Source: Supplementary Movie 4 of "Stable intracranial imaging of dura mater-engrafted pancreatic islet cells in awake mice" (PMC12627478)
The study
The authors place isolated mouse islets on the dura of recipient mice under a glass cranial window, and image the grafts by confocal microscopy in head-fixed mice, awake or anaesthetised.

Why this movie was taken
It belongs to a set on blood flow inside the graft, with awake (Movies 1-2) and isoflurane (Movies 3-4) recordings. This one is under isoflurane. Recipient: C57BL/6J female; for these flow recordings the islets came from non-transgenic littermates, so green is not a calcium sensor. Green: FITC-dextran (2000 kDa) injected into the blood, marking vessels. Red: red blood cells labelled with the far-red dye DiD and injected. Grey: backscattered light, outlining the islet graft. One panel, single confocal plane, about 6 weeks after transplantation. Acquired at 55.5 frames per second (18 ms per frame), displayed at 10 per second. The printed number is the frame number. Scale bar 20 µm. A text card opens the file.

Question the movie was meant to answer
How do red blood cells move through vessels in the islet graft under isoflurane anaesthesia?

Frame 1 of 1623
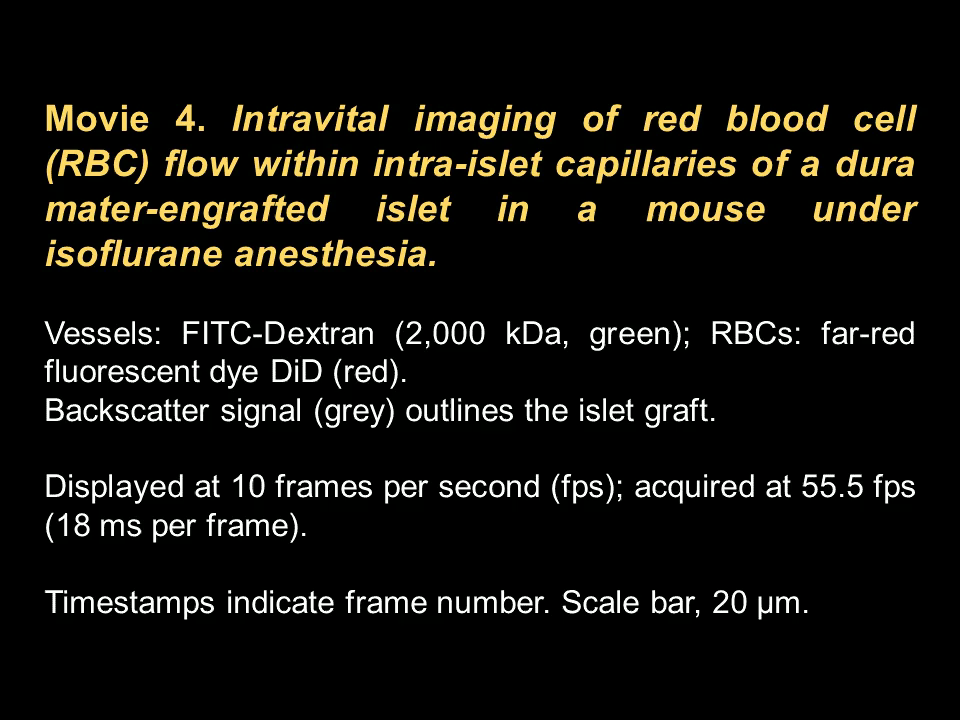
An islet is a small cluster of endocrine cells, mostly insulin-secreting beta cells, that depends on dense capillaries to sense blood glucose and carry its hormones away. Islet capillaries in the native pancreas are fenestrated and receive more blood than the surrounding exocrine tissue. Isolation severs that supply, so a graft on the dura must be reconnected, in other transplant sites by ingrowing host vessels joined by surviving donor endothelium. About six weeks on, this graft should probably have a mature network.

The 2000 kDa dextran is large enough to stay mostly in plasma, so it should fill the open lumens, while the DiD-labelled red cells, only a fraction of all those circulating, act as tracers of speed, direction and route. Unlabelled red cells should exclude dextran and pass as dark gaps. At 18 ms per frame, a cell moving 1 mm/s would travel about 18 µm between frames, so slow capillary transit can be followed but fast flow may blur or skip. Isoflurane dilates many vessels and can lower arterial pressure, so its net effect on graft flow is not obvious beforehand.

This opening frame is only the text card; no vessel, red cell or graft tissue is visible, so the state of perfusion cannot yet be judged.

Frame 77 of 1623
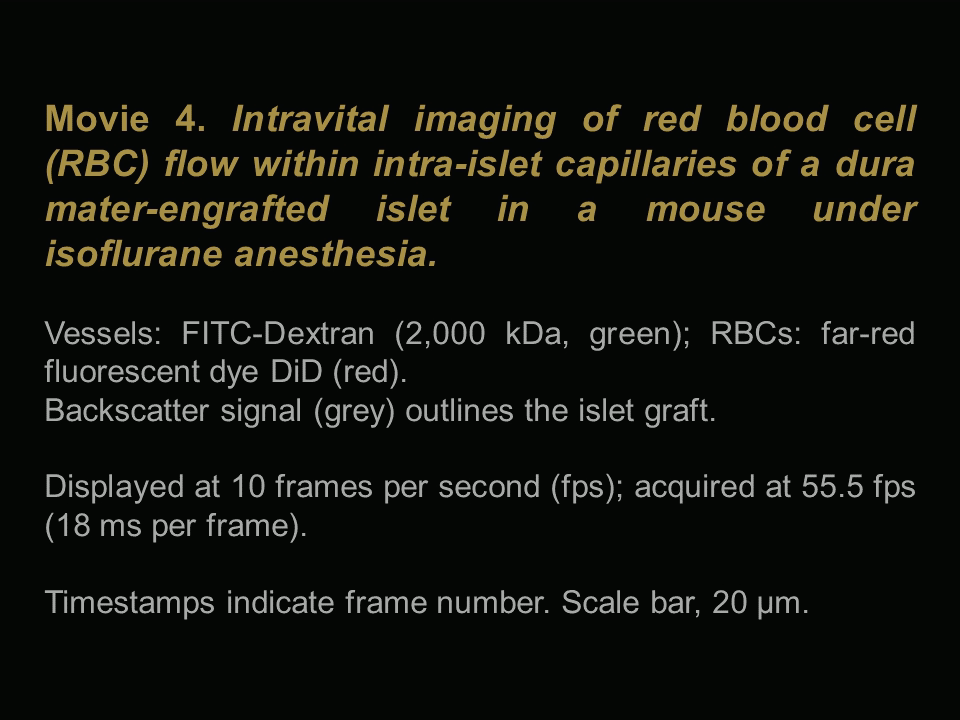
The graft and its circulation have still not come into view: only the text card is shown, now fading toward the recording, so this interval says nothing about perfusion, vessel calibre or red cell movement, and the dimming has no physiological meaning.

The card does narrow the question to capillaries inside the islet. In capillaries generally, the lumen is close to the width of a mouse red cell, about 6 µm, so cells tend to deform and pass in single file, and flow in neighbouring branches can differ in speed, pause or even reverse as pressures shift. If this graft is well connected, labelled cells should cross dextran-filled channels within the islet itself, rather than only in dural vessels around it. A channel filled with dextran but never crossed by a labelled cell would be ambiguous, because it could carry plasma alone or only unlabelled cells.

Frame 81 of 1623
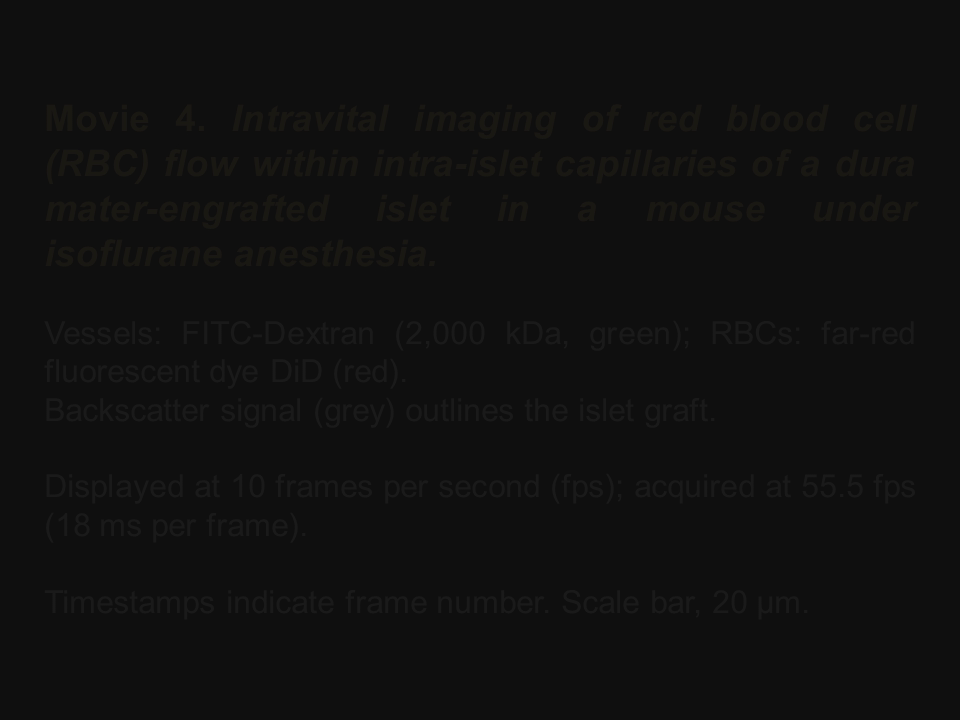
The islet graft and its blood supply remain out of view: the text card has faded almost to nothing, and no dextran-filled lumen, labelled red cell or backscattering graft tissue has appeared behind it. The interval therefore gives no information on perfusion, and the darkening is a title transition, not a loss of signal from the circulation.

Once the graft appears, a single confocal plane will limit what can be concluded. A red cell that vanishes may have followed its capillary out of the plane, so disappearance alone will not show that it stopped. A labelled cell that stays in place over many frames while others pass nearby would be better evidence of stalling or adhesion in that branch. With no awake recording in this file, the flow seen here cannot by itself be attributed to isoflurane.

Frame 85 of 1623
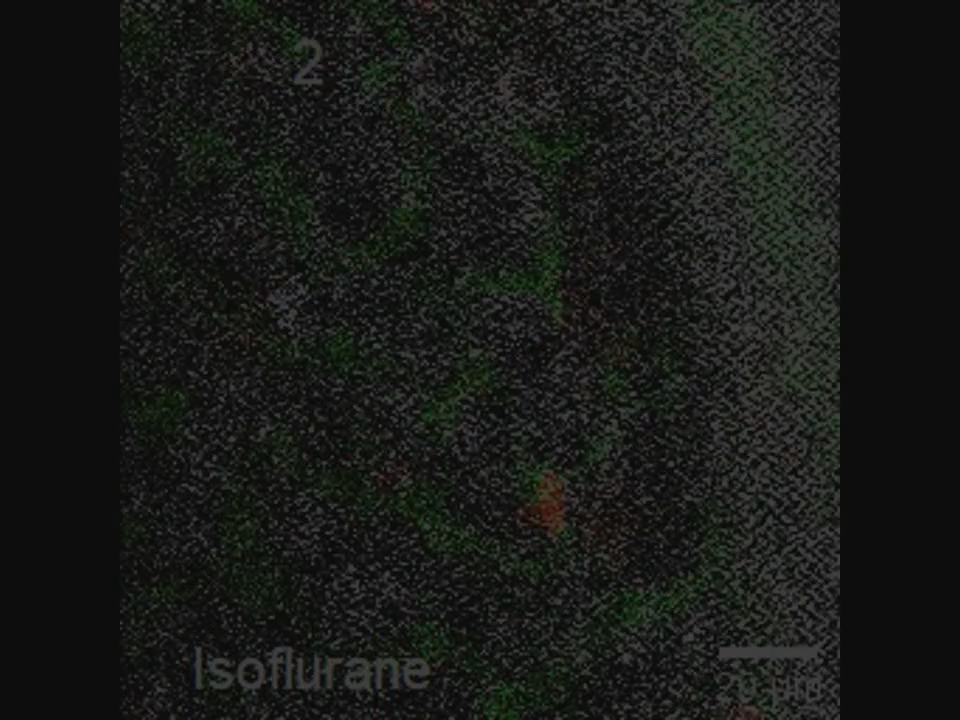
The islet graft is connected to the host circulation: FITC-dextran injected into the blood fills a network of curved, branching lumens, and a strongly DiD-labelled red cell, or possibly a tight pair, sits in or beside one of them. Because both tracers were given through the blood, these channels are open to it, not just surviving donor endothelium. Most lumens are roughly 6 to 8 µm wide, capillary calibre, and they curve around unlabelled tissue that is probably clusters of endocrine cells, keeping those cells close to blood. The network looks broken, probably because capillaries leave the single plane.

A wider vessel, about 14 µm, runs along one side in strongly backscattering tissue. It could be a dural or graft-edge vessel that feeds or drains the capillaries, but its role cannot be told here. The printed counter reads 2, so the recording has only just begun, and neither flow speed nor direction can be judged yet.

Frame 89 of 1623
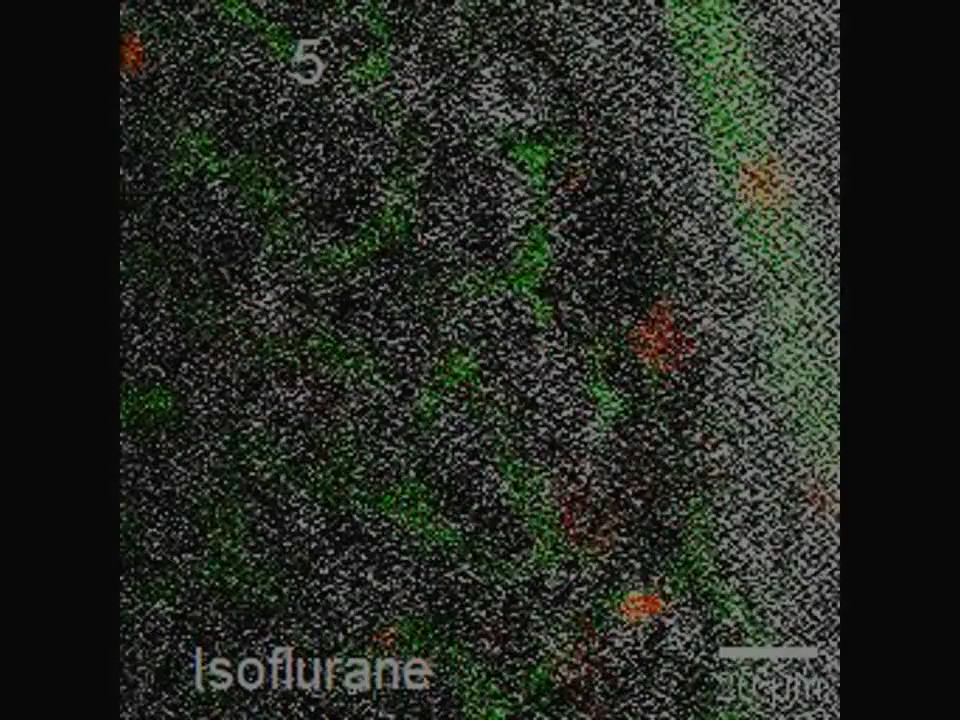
Red cells are moving through the graft quickly enough that the set of DiD-labelled cells in the plane turns over between counter 2 and counter 5, about 54 ms. The strongly labelled cell seen earlier is gone from its place, so it was probably in transit rather than stuck. Where it went is ambiguous: a diffuse cell now lies about 7 µm away beside the same capillary, and a bright one about 28 µm away near the graft edge. The first match would give about 0.13 mm/s and the second about 0.5 mm/s, but no dextran-filled lumen joins the bright cell's capillary to the earlier site in this plane, so the bright cell is the less secure match.

The wider vessel beside the graft now contains a labelled cell, so it carries red cells as well as plasma; its flow direction is still unknown. Another diffuse cell appears between this vessel and the islet capillaries, where little dextran is visible. It probably marks a channel slightly out of focus, meaning that the visible network underestimates the perfused one.

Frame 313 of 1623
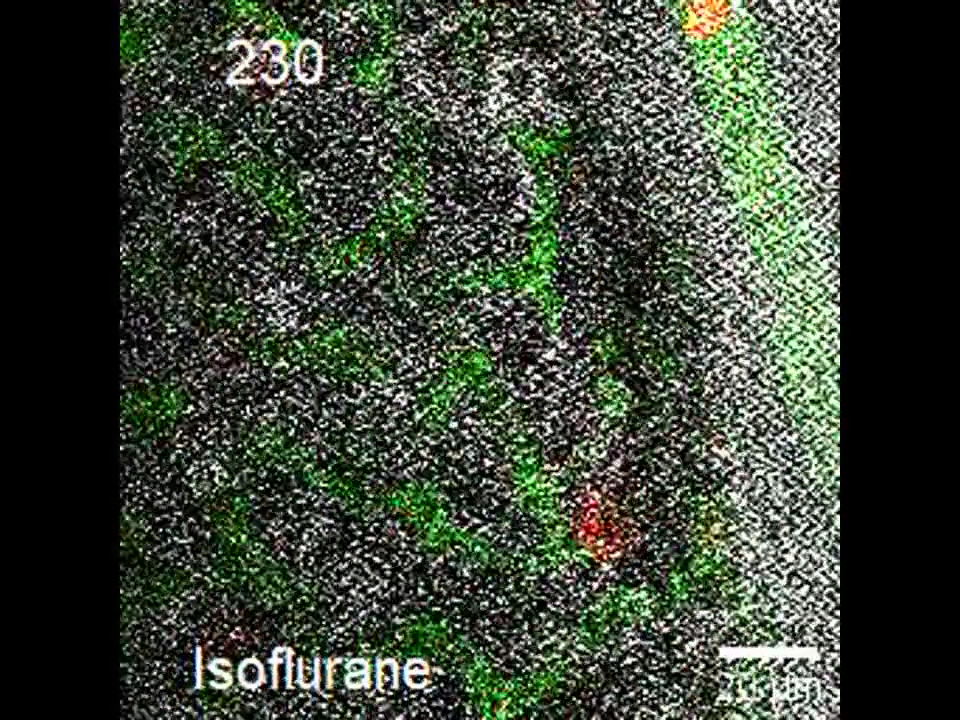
The graft stays continuously perfused over about 4 s (counter 5 to 230), and its red cells can now be followed inward from the margin. The diffuse cell seen at counter 5 between the wider vessel and the islet capillaries is probably the sharp one about 12 µm further in at 8 and another 17 µm on at 11, or 0.2 to 0.3 mm/s, so this faint channel carries blood into the graft. In the branching capillary, a cell at the fork at 203 lies along its core-side arm at 206, about 25 µm on, and deeper still at 209, giving roughly 0.45 then 0.25 mm/s; the capillary carries another cell at 215.

The elongated cell at 227, probably squeezed by a narrow lumen, and the diffuse one about 13 µm away beyond the capillary's foot at 230 fit one cell leaving focus, at about 0.25 mm/s.

Cells in the wider vessel run from the level of the graft-edge fork toward that of the branching capillary's stem, opposite to the faint channel beside them, advancing about 90 µm in 54 ms, or roughly 1.7 mm/s.

The whole graft also jerks 2 to 3 µm toward the margin and back six times, every 0.7 s. This is probably breathing: the heartbeat is far faster, near 500 per minute in female C57BL/6J mice under isoflurane (PMC13104790). Lumens keep their layout and calibre between jerks. Two faint specks near the margin persist and look too small for stalled red cells.

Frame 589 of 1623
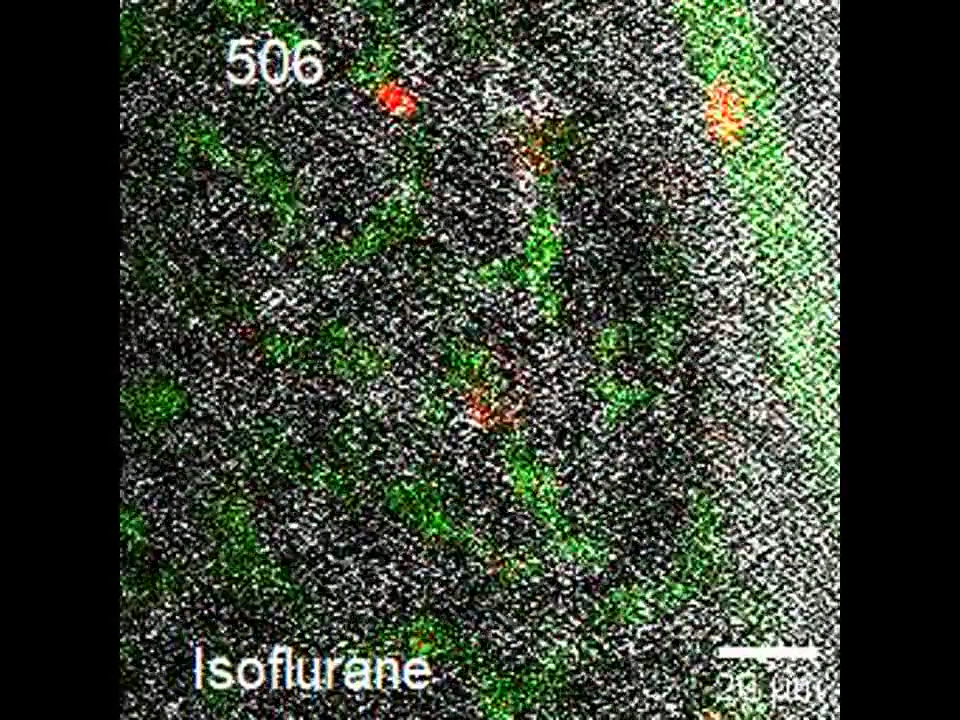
The graft keeps a steady supply over another 5 s or so (counter 230 to 506): DiD-labelled red cells still cross both the core-side and edge capillaries, and the dextran-filled lumens keep their layout and calibre. The arched capillary just below the branching one carries a labelled cell at its crest at 476 and one on its edge-side limb at 479, about 13 µm on, which suggests flow away from the crest at about 0.25 mm/s. Two follow in tandem at 488 and others at 497 and 506, while the limb is clear at 491, so separate cells are taking a favoured route. The islet holds almost no labelled cells at 473 and several by 485. Since few red cells are labelled, that swing probably reflects chance spacing, not a pause in flow.

Brief breaks in the dextran column of the branching capillary, as at 470 but not 473, may be unlabelled red cells displacing plasma, though noise could contribute. Diffuse cells at 470 near the margin again mark the faint channel there.

The wider vessel keeps the direction seen earlier. The hindmost of its cells at 470 fits the one about 95 µm on at 473, roughly 1.8 mm/s, several times faster than the capillaries, so its labelled cells are nearly all replaced within 54 ms. The breathing-like jerks continue every 0.7 s without interrupting flow.

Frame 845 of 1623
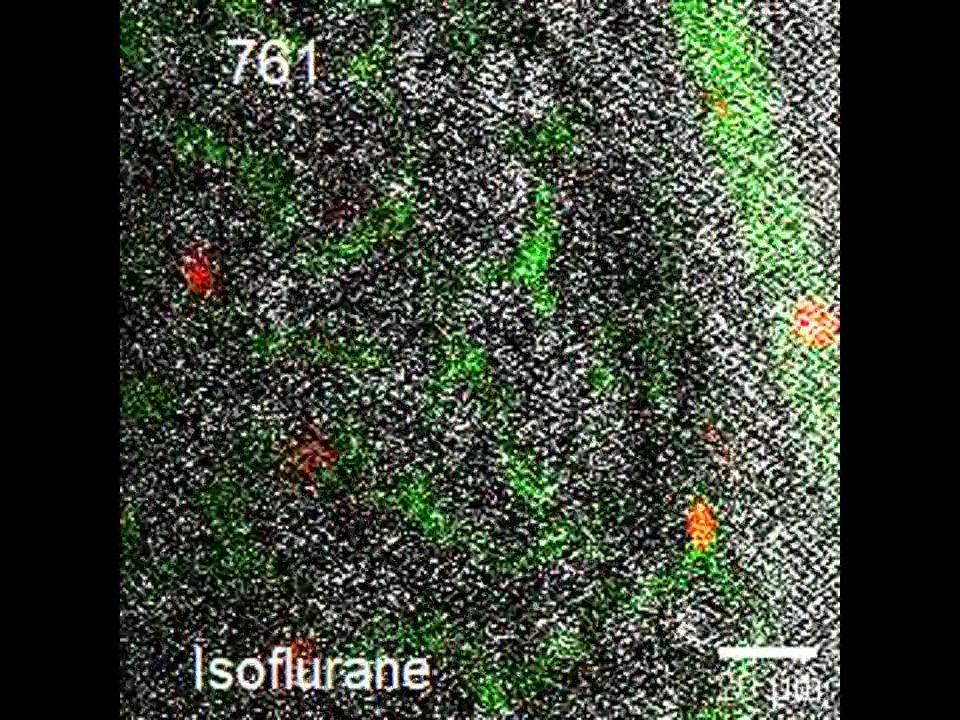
The graft remains perfused at a steady state: over another 4.6 s (counter 506 to 761), DiD-labelled red cells keep renewing in both islet capillaries and the wider vessel, while the dextran-filled lumens keep their layout and calibre. The capillary below the branching one holds a cell at 725, is clear at 731 and holds another at 758, so it remains a working route.

Perfusion also reaches the graft margin, where at 761 an elongated cell about 5 by 10 µm lies at the fork facing the wider vessel, probably stretched along a narrow lumen. A join between the two is possible but not visible. On the core side, another cell appears where little dextran shows; it may nearly fill its lumen or lie in a channel slightly off the plane.

A diffuse core-side cell at 758 and another 10 µm away at 761, if the same, give about 0.2 mm/s. The wider vessel varies from four labelled cells at 725 to almost none at 734, which fits sparse labelling better than changing flow.

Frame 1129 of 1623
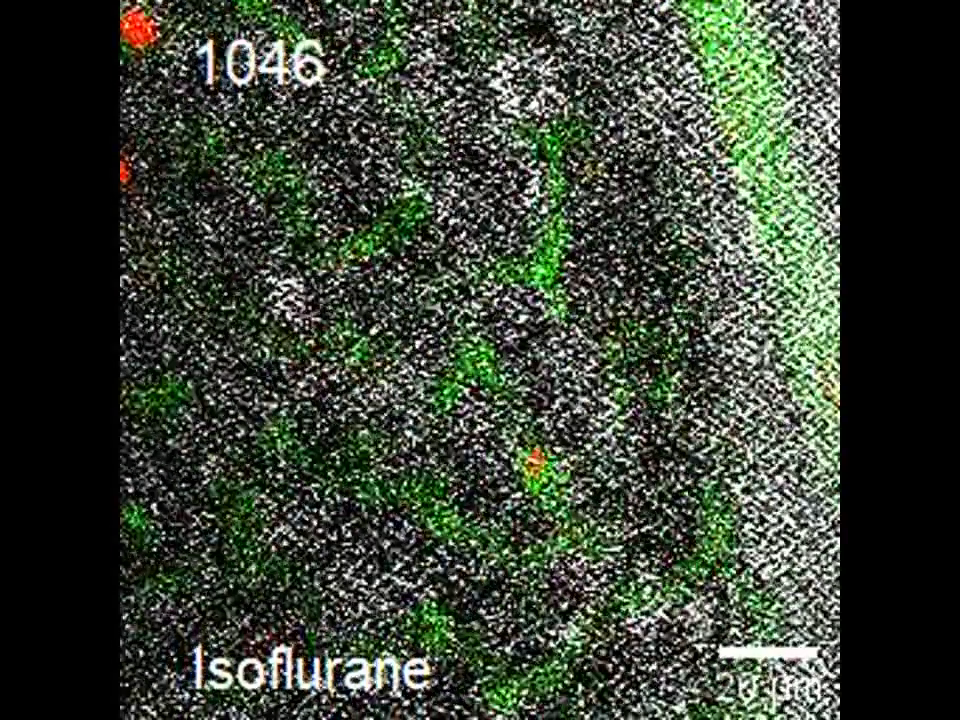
The graft circulation stays steady over another 5 s (counter 761 to 1046), and its red cells now show that flow is shared among neighbouring capillaries. At 1010, two DiD-labelled cells occupy opposite limbs of the arched capillary beneath the branching one; by 1013 both sites are clear and two diffuse cells lie about 25 µm further down, one near each foot. If these are the same cells, blood leaves the crest along both limbs at about 0.45 mm/s, so the crest divides the stream.

The U-shaped core-side capillary is also active: labelled cells appear at one limb at 1025, the other at 1028 and near the first again at 1031. These are successive cells rather than one reversing, since cells in both limbs tend to move away from the base of the U. Such routes would keep surrounding endocrine cells supplied with fresh plasma.

The wider vessel holds a cell at almost the same site at 1025 and 1028, but none there at 1031. Because its cells advance about 90 µm in that time, the second is almost certainly a different cell, not one that slowed.

The breathing-like jerks grow to about 3 µm or more here, and one displaces the graft by nearly 4 µm at 1046, without a lasting change in layout. Dextran-filled lumens keep their calibre, giving no sign of vasomotion.

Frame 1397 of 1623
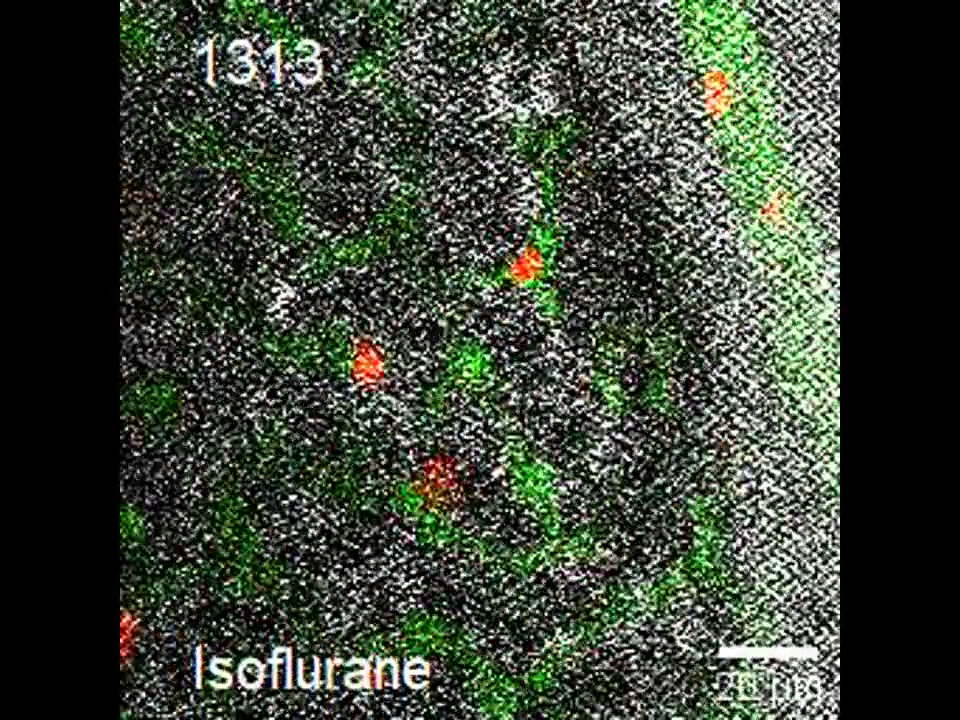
The graft's blood supply is unchanged over a further 4.8 s (counter 1046 to 1313), but one red cell now pauses in a capillary. A DiD-labelled cell on the core-side limb of the arched capillary stays within about 1 µm in every frame seen from 1298 to 1310, at least 0.2 s, and by 1313 a cell lies about 9 µm further toward the foot, probably the same one released. Cells elsewhere kept moving, so the pause was local and brief, perhaps at a bend, a narrowing or behind a blood cell without label. Nothing here shows which.

The limbs were supplied from the crest: a cell sits near it at 1292, and labelled cells occupy both limbs at 1295. In the branching capillary, a cell elongated along its stem at 1310 is followed at 1313 by one at the fork, about 12 µm on. This agrees with the stem-to-fork direction that labelled cells follow repeatedly, at about 0.2 mm/s in this case.

The breathing-like jerks reach their largest size, just over 4 µm, at 1049 and 1085, then shrink to 2 to 3 µm while keeping their 0.7 s rhythm. Dextran-filled lumens return to the same layout and calibre after each, and flow shows no lasting block.

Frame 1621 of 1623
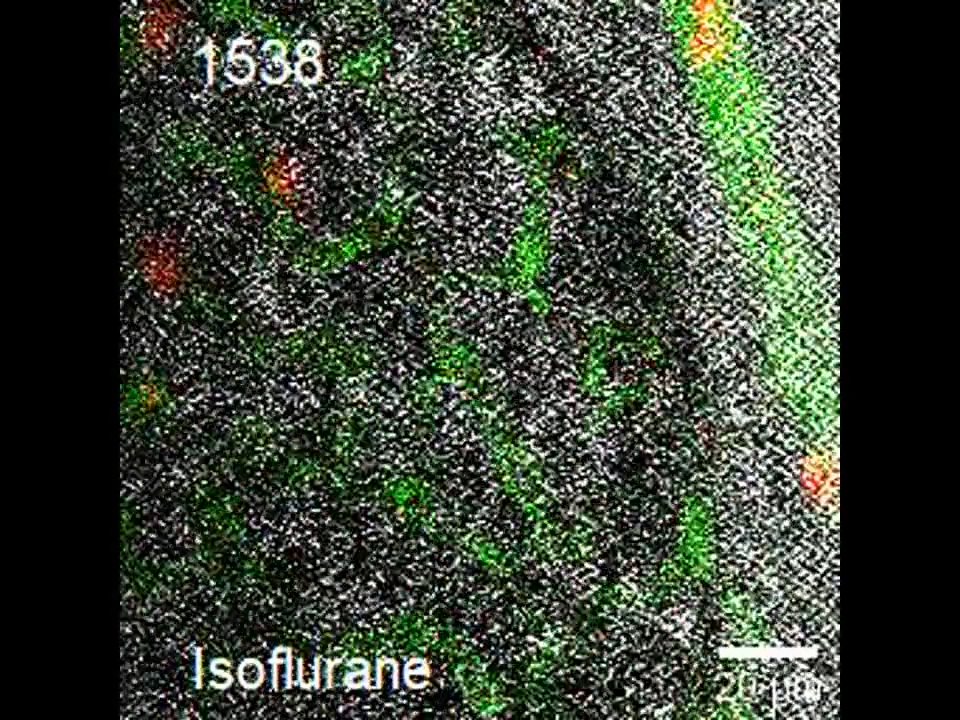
The graft remains perfused to the end of the recording, with its dextran-filled lumens unchanged over the last 4 s (counter 1313 to 1538), and labelled red cells show flow direction in several vessels. In the arched capillary, a faint cell just below the crest at 1517 may be the one about 18 µm further down the edge-side limb at 1520, giving roughly 0.3 mm/s away from the crest; the limb is clear by 1523. Deeper in the graft, a pair at 1517, an elongated signal about 13 µm long at 1520 and a cell at 1523 could be the same cells travelling in tandem toward the graft margin, at about 0.2 to 0.45 mm/s.

The wider vessel has a file of about five cells at 1535 but two at 1538. Its hindmost cell fits the one about 100 µm on at 1538, roughly 1.8 mm/s in the direction seen before, so the file was carried out of view by fast flow rather than dispersed. The breathing-like jerks are smaller now, about 2 µm, but keep their rhythm. Overall, blood moves continuously but unevenly through this graft under isoflurane, without lasting stasis; whether anaesthesia altered that needs the same vessels imaged awake.

